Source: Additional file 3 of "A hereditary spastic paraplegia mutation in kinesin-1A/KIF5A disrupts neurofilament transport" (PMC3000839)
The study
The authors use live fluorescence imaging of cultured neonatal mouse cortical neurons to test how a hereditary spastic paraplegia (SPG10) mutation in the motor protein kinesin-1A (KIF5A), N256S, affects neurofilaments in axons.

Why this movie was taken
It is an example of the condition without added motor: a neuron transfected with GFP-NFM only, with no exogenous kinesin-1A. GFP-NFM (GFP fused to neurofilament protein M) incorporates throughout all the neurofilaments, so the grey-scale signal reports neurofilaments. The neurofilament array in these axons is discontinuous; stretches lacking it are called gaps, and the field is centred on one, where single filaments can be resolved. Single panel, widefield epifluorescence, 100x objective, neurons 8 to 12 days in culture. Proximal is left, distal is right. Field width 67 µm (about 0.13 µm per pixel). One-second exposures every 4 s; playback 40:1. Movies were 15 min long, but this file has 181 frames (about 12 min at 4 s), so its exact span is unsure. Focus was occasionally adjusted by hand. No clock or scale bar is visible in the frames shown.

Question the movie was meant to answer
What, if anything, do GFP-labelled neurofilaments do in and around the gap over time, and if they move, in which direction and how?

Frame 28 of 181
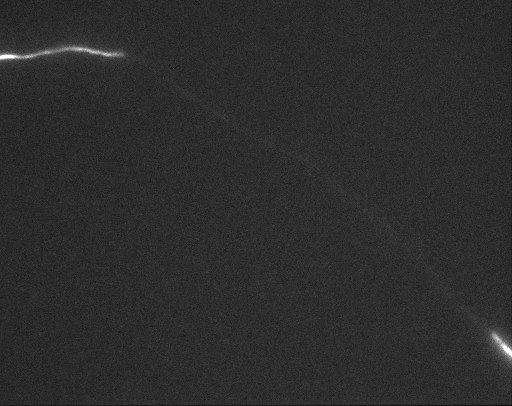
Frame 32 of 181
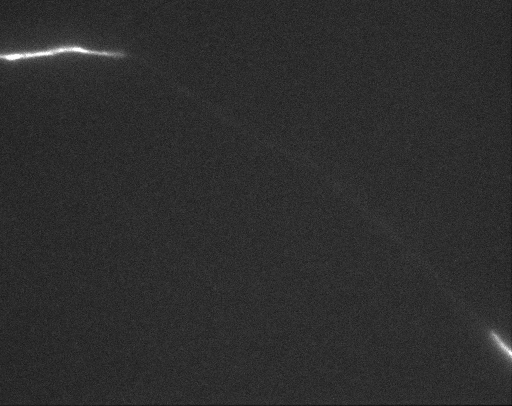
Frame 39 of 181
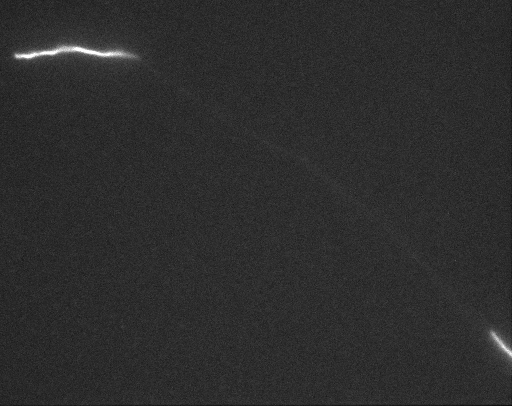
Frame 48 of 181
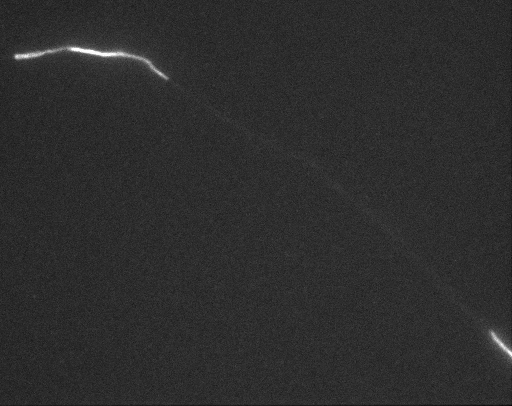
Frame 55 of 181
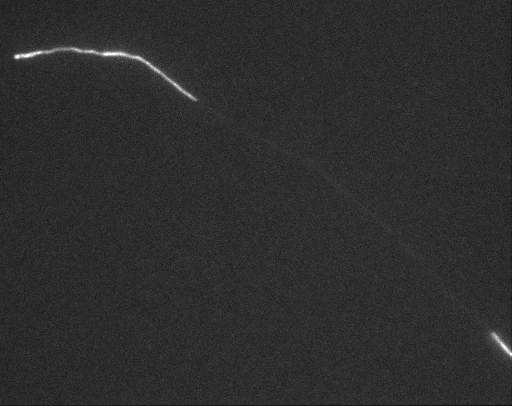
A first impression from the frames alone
A neurofilament overtakes a paused neighbour and may fold that neighbour's rear as it passes. Frames: from about frame 11 to 26, a strand of single-filament brightness reaches from the edge of view to its paused tip, about 16 µm or more. The filament that later leaves is only about 14 µm long. If the early strand was one filament, the departing filament must be a different one, so this length test supports overtaking over simple handover. Between frames 32 and 37 the assembly's rear enters view while the leading tip stays still, and afterwards the parked filament spans about 14.5 µm with a rear 3-4 µm nearly twice as bright. Inference: the passing filament, or a motor linking the two, dragged the paused filament's rear forward and doubled it back. A filament would then be able to reshape a neighbour without moving it as a whole. The background describes filaments as cargo moving along microtubules and does not predict this side-by-side mechanical coupling.

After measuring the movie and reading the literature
Paused nerve filament folds while another overtakes it
In one recorded encounter in a living nerve fibre, a neurofilament slid past a parked one, and around that time the parked filament's rear end doubled back like a hairpin; whether the passing filament caused this was not tested.

A neurofilament is a long flexible polymer pulled in short bouts by microtubule motors. This movie was published as a single filament crossing a gap. The first reader saw more at the gap's edge: the departing filament overtakes a parked one, whose rear seems to be dragged into a fold. There is one such event. The tests that would settle its cause, two-colour filaments and many encounters, cannot be run here.

The overtaking is seen. A single-strand signal becomes a two-strand signal behind a front that enters at frame 28, passes the parked tip near frame 39 and leaves single-strand signal behind. The leaver is 13.8 µm long throughout. The earlier strand is at least 16 µm, and its visible proximal part moved with its tip, so handover is excluded.

The fold is well supported. After the encounter the parked filament spans 14.4 µm with a 3.3 µm rear at 1.9 times brightness. Span plus bright length stays at 135.0±2.0 px, 17.7 µm, while both parts vary. Between frames 83 and 84 the rear backs up 9.4 px and the inner edge 16.7 px with the tip still, near the twofold ratio of a hairpin and unlike a rigid rider. The sum dips to about 126 px at frames 116-124 and is poorly fixed at frames 31-42.

The cause is untested. Geometry implies that most of the fold formed during the passage, but the rear was about 12 px off-screen beforehand. Against drag, the three-layer zone first appears at frame 31 when the passing tip had not moved since frame 30, and the fold later shortens at frame 84 and lengthens at frames 126-134 with no filament passing. For drag, the fold and the passing filament advance together at frames 31-32, 36-38 and 40-43. In the one passage measured elsewhere, a short paused filament stayed 26 px long, so folding accompanied 1 of 2 measured passages. I favour motors on the parked filament's own end.

The source text read does not describe overtaking or folding, and Figure 2 skips the encounter. Folding itself is known: a later paper from the same laboratory says neurofilaments often fold back on themselves, citing a study I could not open. What is left is one measurable case of known folding that coincided with overtaking; passing-induced folding stays at 0.2.

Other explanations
1. Drag or a shared motor: fits onset and the co-movements at f31-32, f36-38 and f40-43; not needed for the later refolding, and does not match f30-31. About 0.25 as cause. 2. A separate short filament on the parked one: fits 1.9x brightness; contradicted by bright length 24.9 to 17.6 px in one frame, coincident rears, and opposite change of span. About 0.07. 3. Two abutting filaments that later overlap: also conserves span+overlap, but needs coincident rears and joint translation in f5-16 and f96-110. About 0.05. 4. Part of the fold already present off-screen: at most about 6 px if contour is constant; about 0.15. 5. Focus, bleaching or saturation: levels change by whole strands with moving edges; under 0.02 for the persistent fold, but they do blur f28-38. 6. Handover: excluded by the continuous moving step and by 13.8 against at least 16 µm.

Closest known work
PMC9410771 (opened, passages) is the nearest opened: it states neurofilaments 'often fold back on themselves in complex ways', tend to unfurl when they move, shuttle as in a tug-of-war, and only rarely move while folded, citing Taylor 2012 and Fenn 2018b. Same: fold-back of single axonal neurofilaments. Differs: the passages read do not mention folding during passage of another filament; that coincidence (n=1) is all that is left as new. PMC6019213 (Fenn 2018b, the folding study) and PMC6005378 (Fenn 2018a): tried, not openable, so the coincidence may already be in print. PMC10035772 (opened, passages): long flexible polymers, stop-and-go movement; no folding in the passages read. PMC3000839 (opened): source.

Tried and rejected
Total intensity normalised to a mid-filament segment: 117, 123, 119, 116, 120, 114, 112 from before to late; it drifts too much to test for added material. Fits at f26-29 are degenerate (f28 returned a 13 px fold by mistaking the incoming tip for it). Pattern correlation over s 45-100 at f5-16 was ambiguous. At f116-124 the contour sum drops to about 126 with brightness ratio 1.6-1.8 and a bright spot at s about 60, recovering to 136 by f128-134; a stored loop is possible, not proved. S5 threshold gave 51 px at f68-74 because the window included the passing filament.

